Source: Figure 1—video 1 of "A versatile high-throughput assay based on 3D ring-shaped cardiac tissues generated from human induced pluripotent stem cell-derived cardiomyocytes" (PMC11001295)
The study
The authors mix cardiomyocytes made from human induced pluripotent stem cells (line SKiPSC-31.3, healthy donor) with adult human dermal fibroblasts, normally 3:1, and seed them on a moulded polyethylene glycol gel in a 96-well plate. Each well has up to 21 ring-shaped cavities, each around a soft, transparent central pillar. They test whether the assay suits mechanical measurements and drug testing.

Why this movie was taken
It is part of the basic description of the tissues, showing several rings of one well in one field. Brightfield, ×4 objective, day 14 after seeding according to the caption; no fluorescent marker and no drug mentioned. The view is a single panel with six rings in two rows of three. The dark rings are the tissues; the clear area inside each is the central pillar. No clock or scale bar is printed and the frame interval is not stated; the paper gives ring size as about 400 µm.

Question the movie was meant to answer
Do the rings and their central pillars change shape or move over time, and how do the different rings compare?

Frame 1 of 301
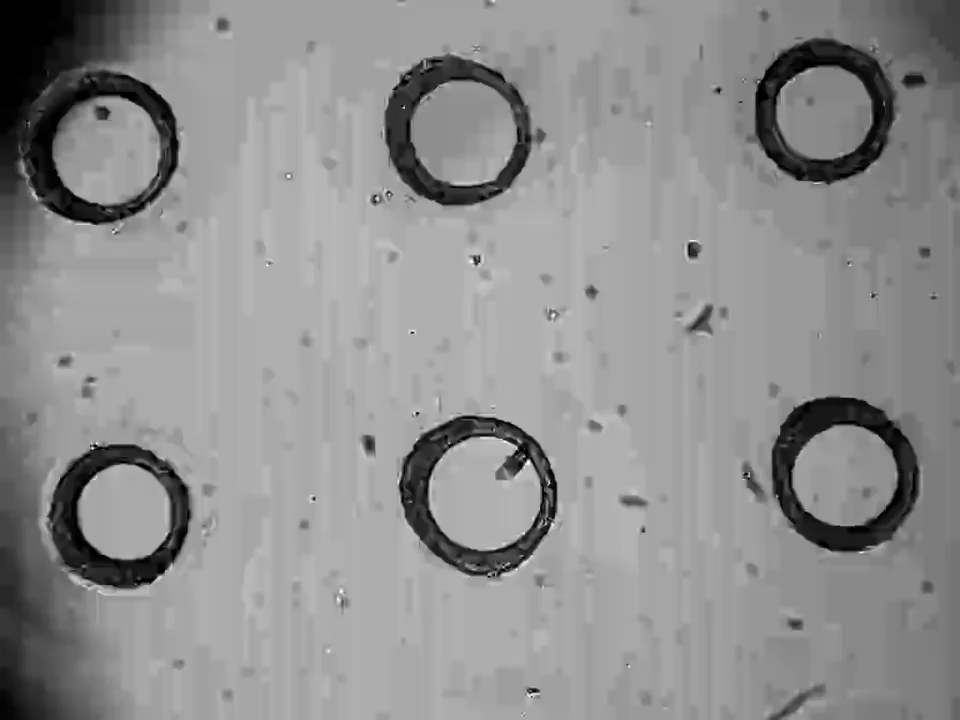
Each ring is a miniature strip of heart muscle closed on itself, built by human cardiomyocytes and dermal fibroblasts that settled around a soft gel pillar and knitted together. In engineered heart tissues generally, fibroblasts supply matrix and steady tension that compact the cell mass, while cardiomyocytes couple electrically through gap junctions. An action potential lets calcium in, triggers more release from the sarcoplasmic reticulum and drives actin–myosin shortening. With cells running around the ring, shortening should squeeze the pillar, whose elastic recoil re-stretches the muscle as calcium is cleared. The pillar is thus both load and force gauge, and the movie can test whether the rings deform it and whether they do so alike.

At this moment all six tissues are continuous, dense enough to block transmitted light and closed around clear, nearly circular pillars, so compaction has succeeded without a visible break. The muscle is unevenly distributed: the left and middle rings of both rows have one flank roughly twice as thick as the opposite one, while the right-hand rings are more even, probably because cells settled unequally in the mould. Thin segments may strain more than thick ones. One still cannot show whether any ring is contracted or relaxed, and brightfield cannot separate the two cell types.

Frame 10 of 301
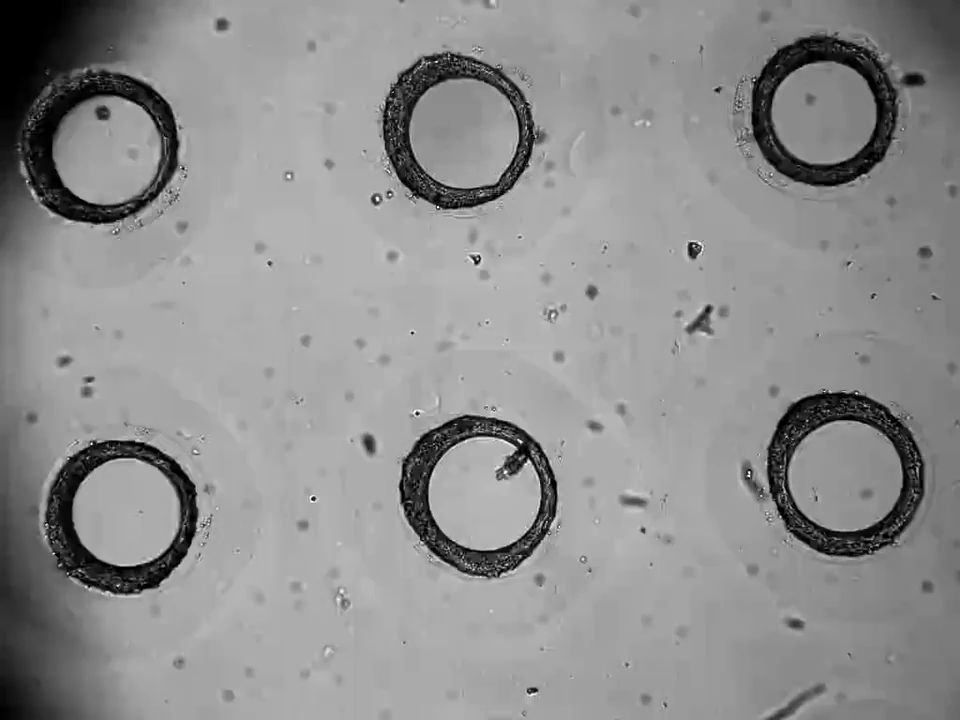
Four rings are relaxing, each caught at a different stage: their pillars, squeezed at the start, are springing back and re-stretching the muscle. The lower-left tissue shows this best. Its pillar widens by about a seventh in diameter while its outer edge also moves outward, so the whole muscle band lengthens around the gel. The upper-right ring is still fully squeezed until about frame 3, then opens by about 10%. The lower-right, already part-way open, gains a similar amount and is nearly at rest by frame 8, and the upper-middle finishes the last few percent. The first frame therefore caught these tissues contracted, but not in step.

The lower-left recoil is steady over most of the interval, then slows towards a plateau, as expected if calcium is being pumped back into the sarcoplasmic reticulum, cross-bridges detach and stored elastic energy is released. Neither calcium nor force is measured here.

The upper-left and lower-middle rings hardly change. They may be resting between beats or not beating, so uniform behaviour across the well is not yet shown. The sharper tissue texture comes from video compression easing, not remodelling.

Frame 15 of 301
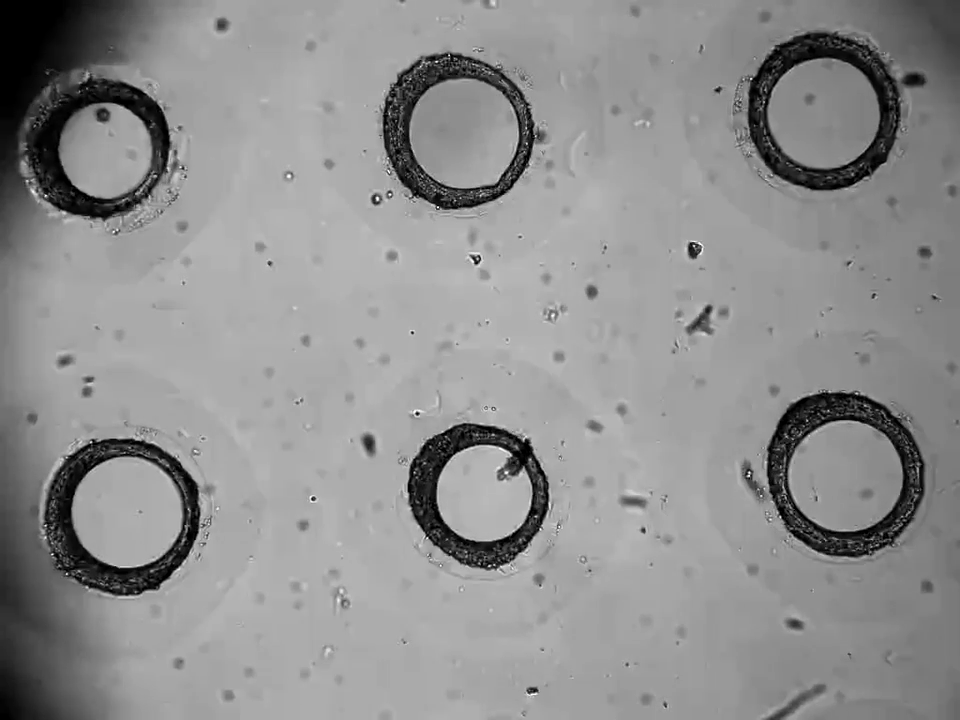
The upper-left and lower-middle tissues have now started a beat, so their quiet in the last interval was rest between contractions, not failure to beat. In both, the muscle shortens along the ring and squeezes the pillar: the clear centre narrows by about 15% in diameter while the outer edge is also drawn inward. Shortening begins around frame 12 in both and is still progressing at frame 15, so peak contraction may not have been reached. Underneath, an action potential has probably raised calcium and recruited cross-bridges.

Meanwhile the upper-right pillar keeps widening and the lower-left one opens slightly further, late relaxation as the gel re-stretches the muscle. The upper-middle and lower-right tissues barely change and appear to be at rest.

Opposite phases in one field rule out focus or stage drift, and suggest that each ring is paced by its own cardiomyocytes, with no tissue bridge visible between rings. The near-simultaneous start of two rings could be coincidence.

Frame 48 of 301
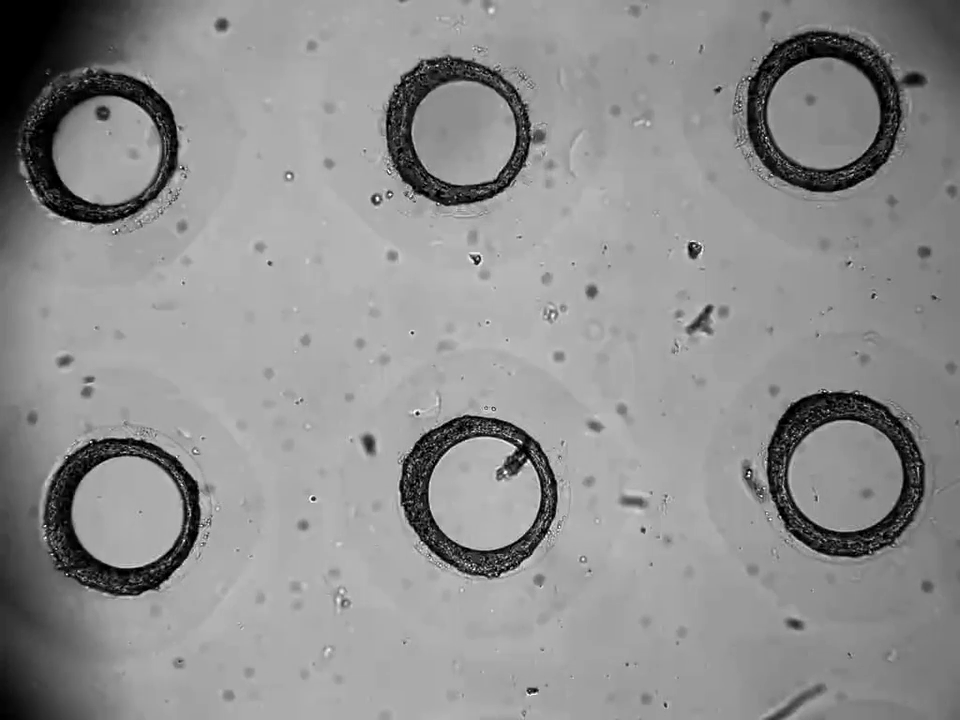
The upper-left and lower-middle tissues complete their beat. Their squeeze reaches about 16–17% and holds near its peak until about frame 21, then each pillar springs back to full width, the upper-left by about frame 34 and the lower-middle by about frame 37, and stays flat. The lower-middle ring thus holds longer and opens more slowly, although the two began together. Its thick and thin flanks move outward by similar amounts and the pillar stays round, so the closed muscle band spreads its tension around the gel.

Recoil takes about twice as long as shortening. Slow calcium removal and cross-bridge detachment probably limit it; in other work, iPSC-derived cardiomyocytes have calcium transients that decline more slowly than those of adult cells (PMC5808345). Differences in muscle mass or pillar stiffness could also contribute.

The upper-middle tissue, quiet until about frame 46, now begins to contract, narrowing its pillar by several percent. The lower-left and both right-hand rings stay wide and nearly still, resting between beats. This strengthens the case for separate pacing, although two rings have shared nearly the same onset once.

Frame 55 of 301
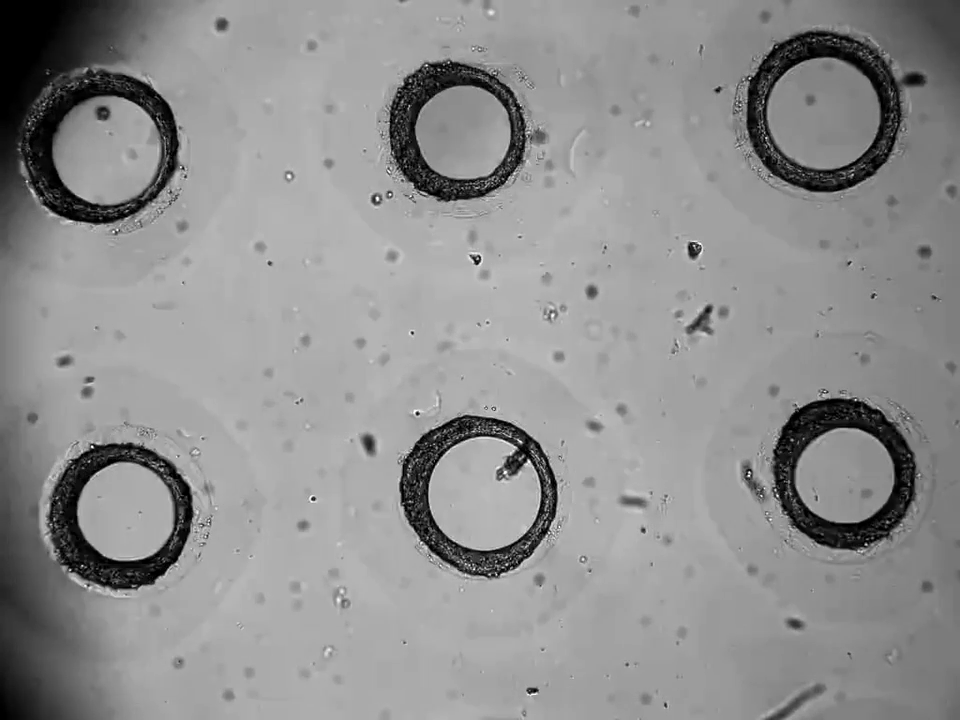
Both lower outer tissues now start a new beat. The lower-right muscle begins shortening around frame 51 and the lower-left about a frame or two later; by frame 55 their pillars are about 15% and 12% narrower, the lower-left still closing. Since the outer edge moves in less than the inner one, the band thickens slightly as it shortens, as expected of nearly constant-volume muscle. Such rapid, whole-ring shortening fits an action potential spreading quickly through coupled cardiomyocytes, although no travelling wave can be resolved here. The thick and thin flanks start moving at the same time, and a pale fringe of loose material stays behind outside the lower-right ring.

The upper-middle tissue deepens the contraction it had begun, its pillar now about 16% below resting width. The upper-left and lower-middle tissues stay relaxed.

The upper-right ring also remains at rest. It relaxed some seven frames after the lower-right one at the start, so its later firing now is expected: the two neighbours were already out of step and remain so. That fits separate pacing, or a fixed delay between them, which one beat cannot tell apart.

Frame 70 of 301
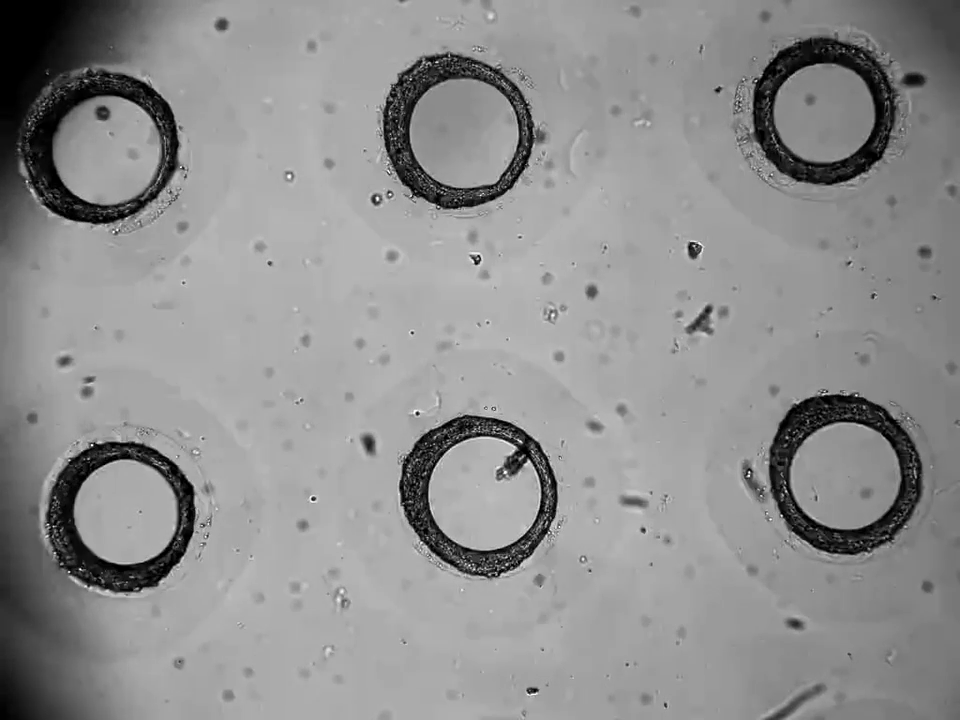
The upper-right tissue now fires its own beat while the three rings that were contracting let go. Its muscle starts shortening around frame 57, narrows the pillar by about 16% by frame 63, holds it until about frame 67 and is just re-lengthening by frame 70. It contracts about six frames after its lower-right neighbour, a lag close to the one seen in their first relaxation. The loose fringe around it stays put as the muscle pulls away, so this material, perhaps stray cells or matrix, carries little of the ring's tension.

The upper-middle pillar re-expands by about 18%, nearly finishing by frame 68. The lower-right ring begins relaxing by about frame 62 and the lower-left a frame or so later, in the order they contracted; both recoils are still incomplete. Falling calcium probably lets cross-bridges detach, so the compressed gel can stretch the muscle again.

The upper-left and lower-middle tissues stay at rest, so their second beat is at least 58 frames after the first.

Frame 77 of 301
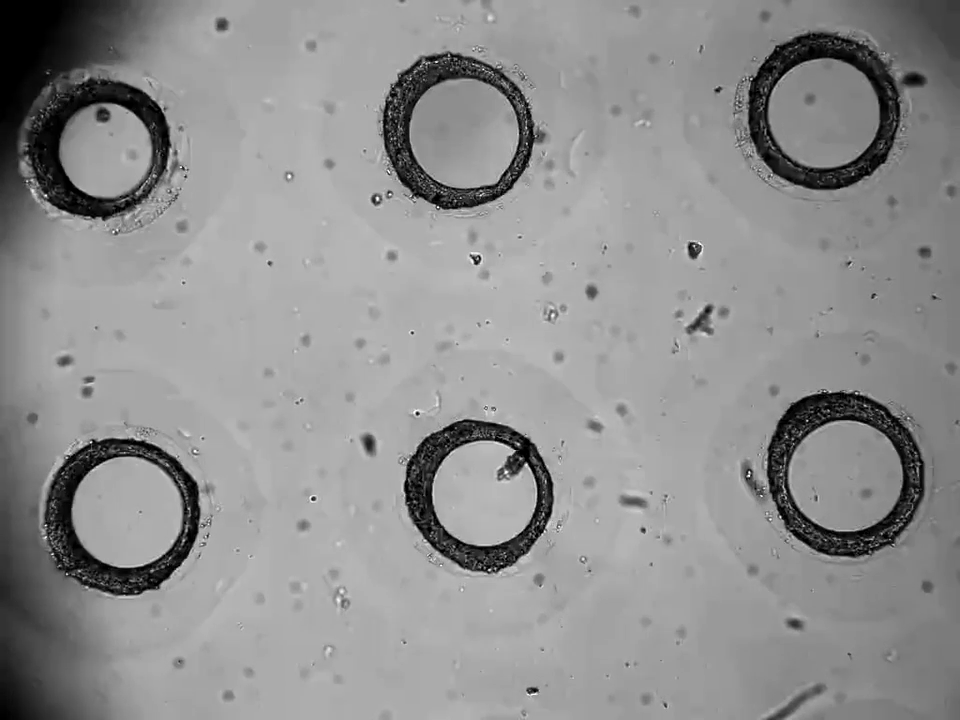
The upper-left and lower-middle tissues begin their second beat close together, giving a first reading of their cycles: about 62 and 64 frames from onset to onset. The upper-left muscle starts shortening at about frame 73 and has narrowed its pillar by roughly 13%. The lower-middle follows some two frames later and is only about 7% in, so it is probably still shortening. Their rhythms are therefore close but not locked; similar pacemaker rates could explain this without any link, though two beats cannot exclude weak coupling. Around the upper-left ring, the loose fringe stays behind as the muscle retracts, like the fringes at the right-hand rings.

The upper-right tissue ends its squeeze: its pillar widens steadily by a further 11%, as cross-bridges presumably detach and the gel re-stretches the band. The lower-left and lower-right pillars widen by about 6% and 4%, completing the recoil they had begun. The upper-middle tissue rests.

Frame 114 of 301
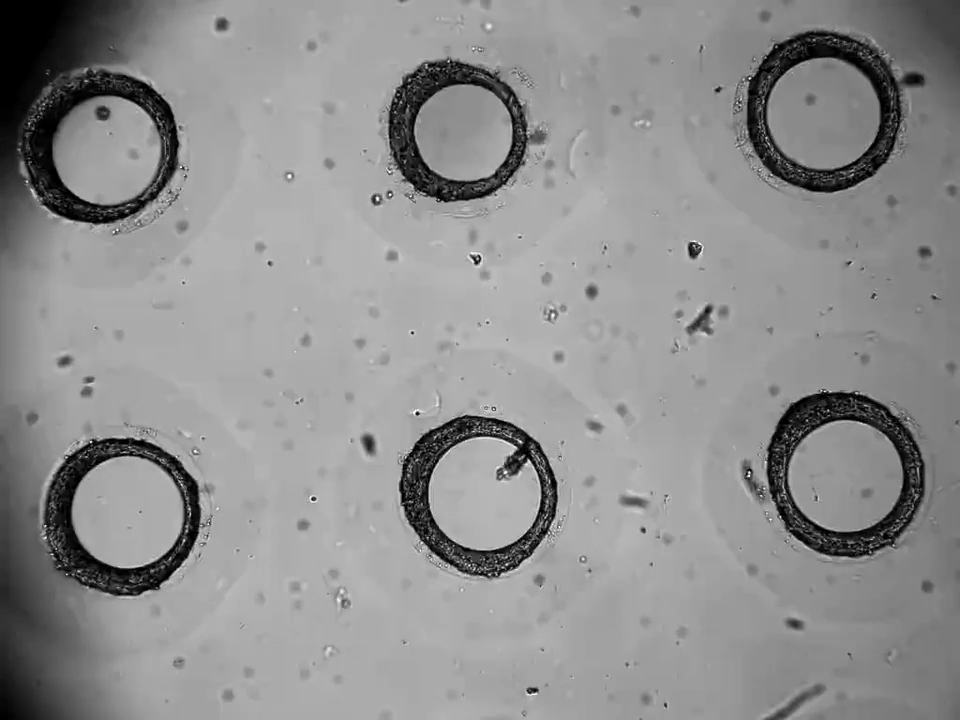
The upper-left and lower-middle tissues finish their second beat, with the lower-middle a few frames behind. The lower-middle muscle was indeed still shortening at frame 77: by about frame 83 its pillar is some 17% narrower than at full relaxation. The upper-left pillar recovers mainly between frames 84 and 93, the lower-middle between 87 and 99, so the lag at recoil is about four frames against two at onset, because the lower-middle again holds longer. Recoil is again slower than shortening, so slow relaxation looks like a repeatable property of these two tissues, probably limited by calcium removal and cross-bridge detachment.

The upper-middle tissue starts its next beat around frame 110, narrowing its pillar by about 13% by frame 114, probably before its peak. Its onset-to-onset interval is therefore about 63 frames, between those of the other two, as expected of similar but separate pacemakers.

Both lower outer tissues stay at rest, so their current cycles already exceed about 61–63 frames. The upper-right muscle also rests after a slight final re-lengthening.

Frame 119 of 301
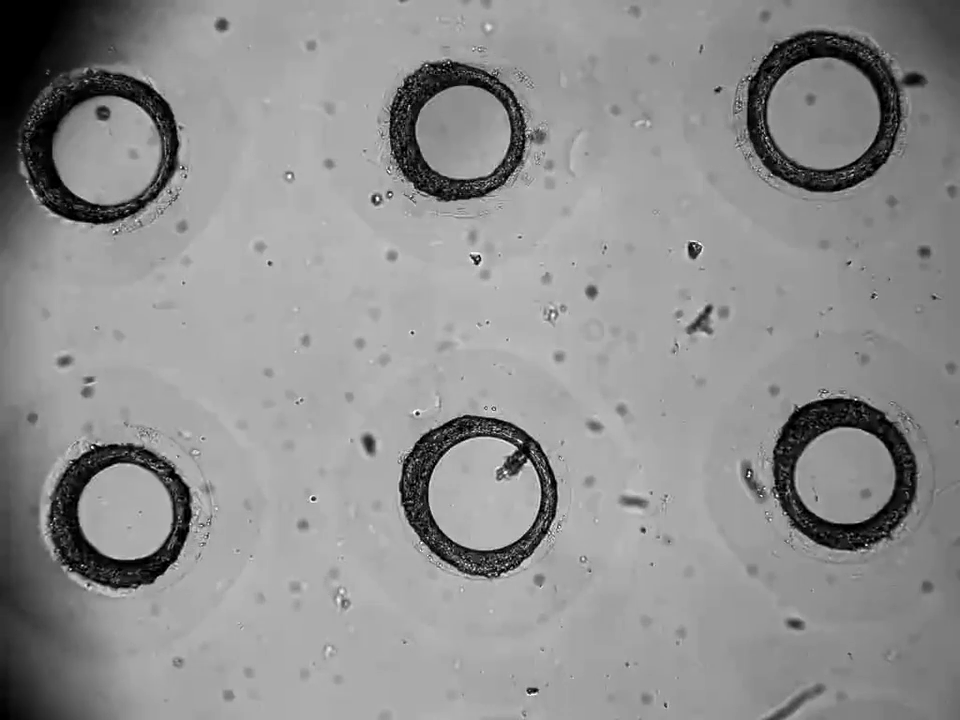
Both lower outer tissues fire their next beat, giving a first cycle estimate for each: about 63 frames for the lower-left ring and about 65 for the lower-right, close to the upper-left and lower-middle rings. Both start shortening around frame 115 and are most of the way into their squeeze by frame 119, with their pillars narrower by roughly 14%. On the previous beat the lower-right led by about two frames; that lead has now closed, so their timing is not fixed, as expected of independent pacemakers with similar rates.

The lower-left muscle pulls away from its loose fringe, and its thin flank moves inward about twice as far as its thick one. The pillar therefore shifts slightly toward the thicker muscle, perhaps because the thick flank is stiffer or grips the gel more firmly.

The upper-middle pillar narrows only a few percent more, so that contraction is near its peak. The other three tissues rest; the upper-right has now waited about 62 frames since its last onset.

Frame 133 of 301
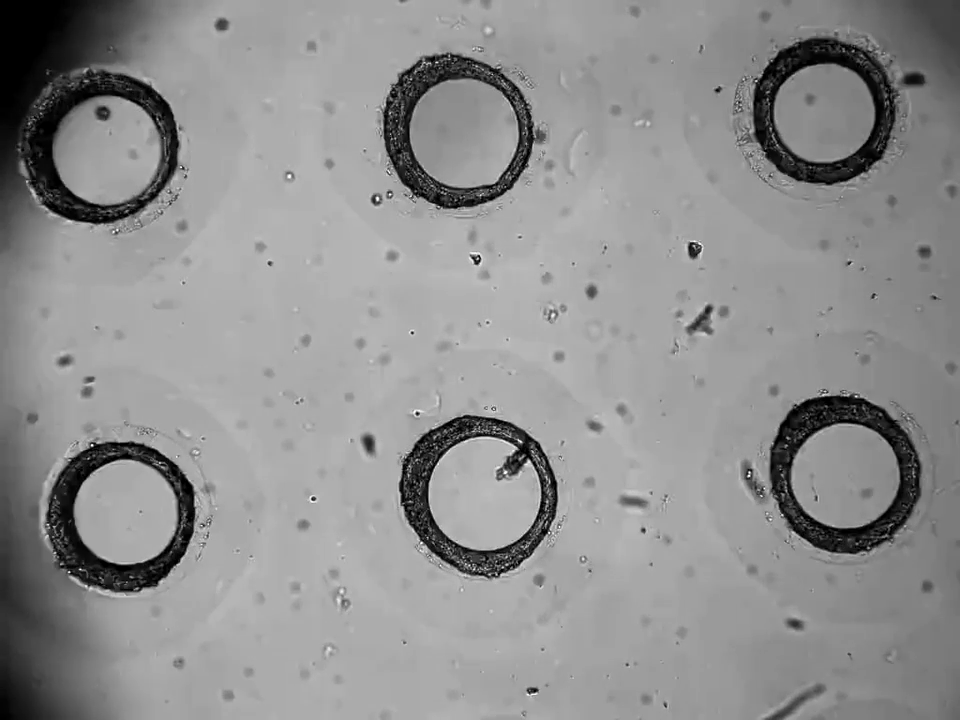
The upper-right tissue fires its second clear beat, the last of the six to give a cycle estimate. Its muscle starts shortening around frame 120, about 63 frames after its previous onset, holds its pillar roughly 16% narrower from about frame 125 to 130, and is just starting to re-lengthen by frame 133. All six rings therefore cycle at similar intervals while keeping different phases. Similar pacemaking cells in shared medium and temperature could explain this without a link between tissues. The loose fringe again stays behind as the band retracts.

The upper-middle pillar widens by about 18%, followed by the two lower outer pillars. These first close to about 17% below rest, then regain some 13% by frame 133. Having contracted together, they also let go together, from about frame 126, so their contractions last equally long. Calcium removal and cross-bridge detachment probably allow the gel to re-stretch the muscle; both recoils are incomplete.

The upper-left and lower-middle tissues remain at rest, with their next beat due soon if their rhythm holds.

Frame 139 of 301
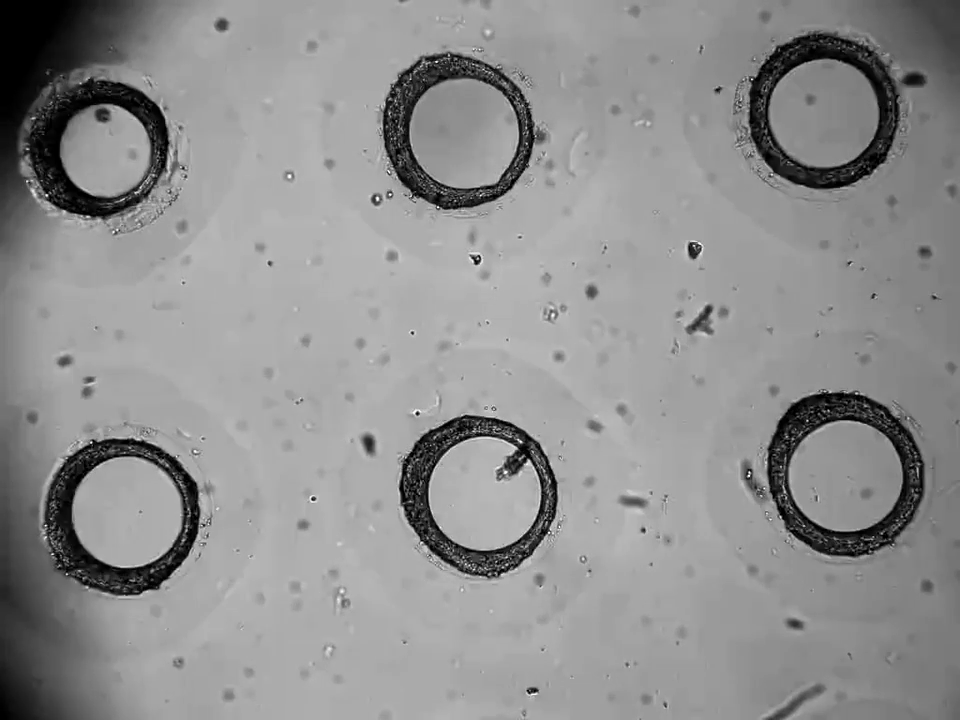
The upper-left tissue fires its third beat, but the lower-middle tissue does not follow. The upper-left muscle starts shortening around frame 133–134, about 60 frames after its last onset, and narrows its pillar by roughly 15% by frame 139, leaving the loose fringe behind. The lower-middle pillar is still fully wide, so its lag has grown from nothing on the first beat, to about two frames on the second, to at least five now. A widening gap argues against tight coupling and supports two separate pacemakers with slightly different periods, although beat-to-beat variation could contribute.

The upper-right tissue lets go, and its pillar widens by about 10% after a squeeze about as long as last time. Both lower outer pillars widen a further 6%, completing their recoil, probably as the last cross-bridges detach and the gel and tissue settle viscoelastically. The upper-middle tissue rests.

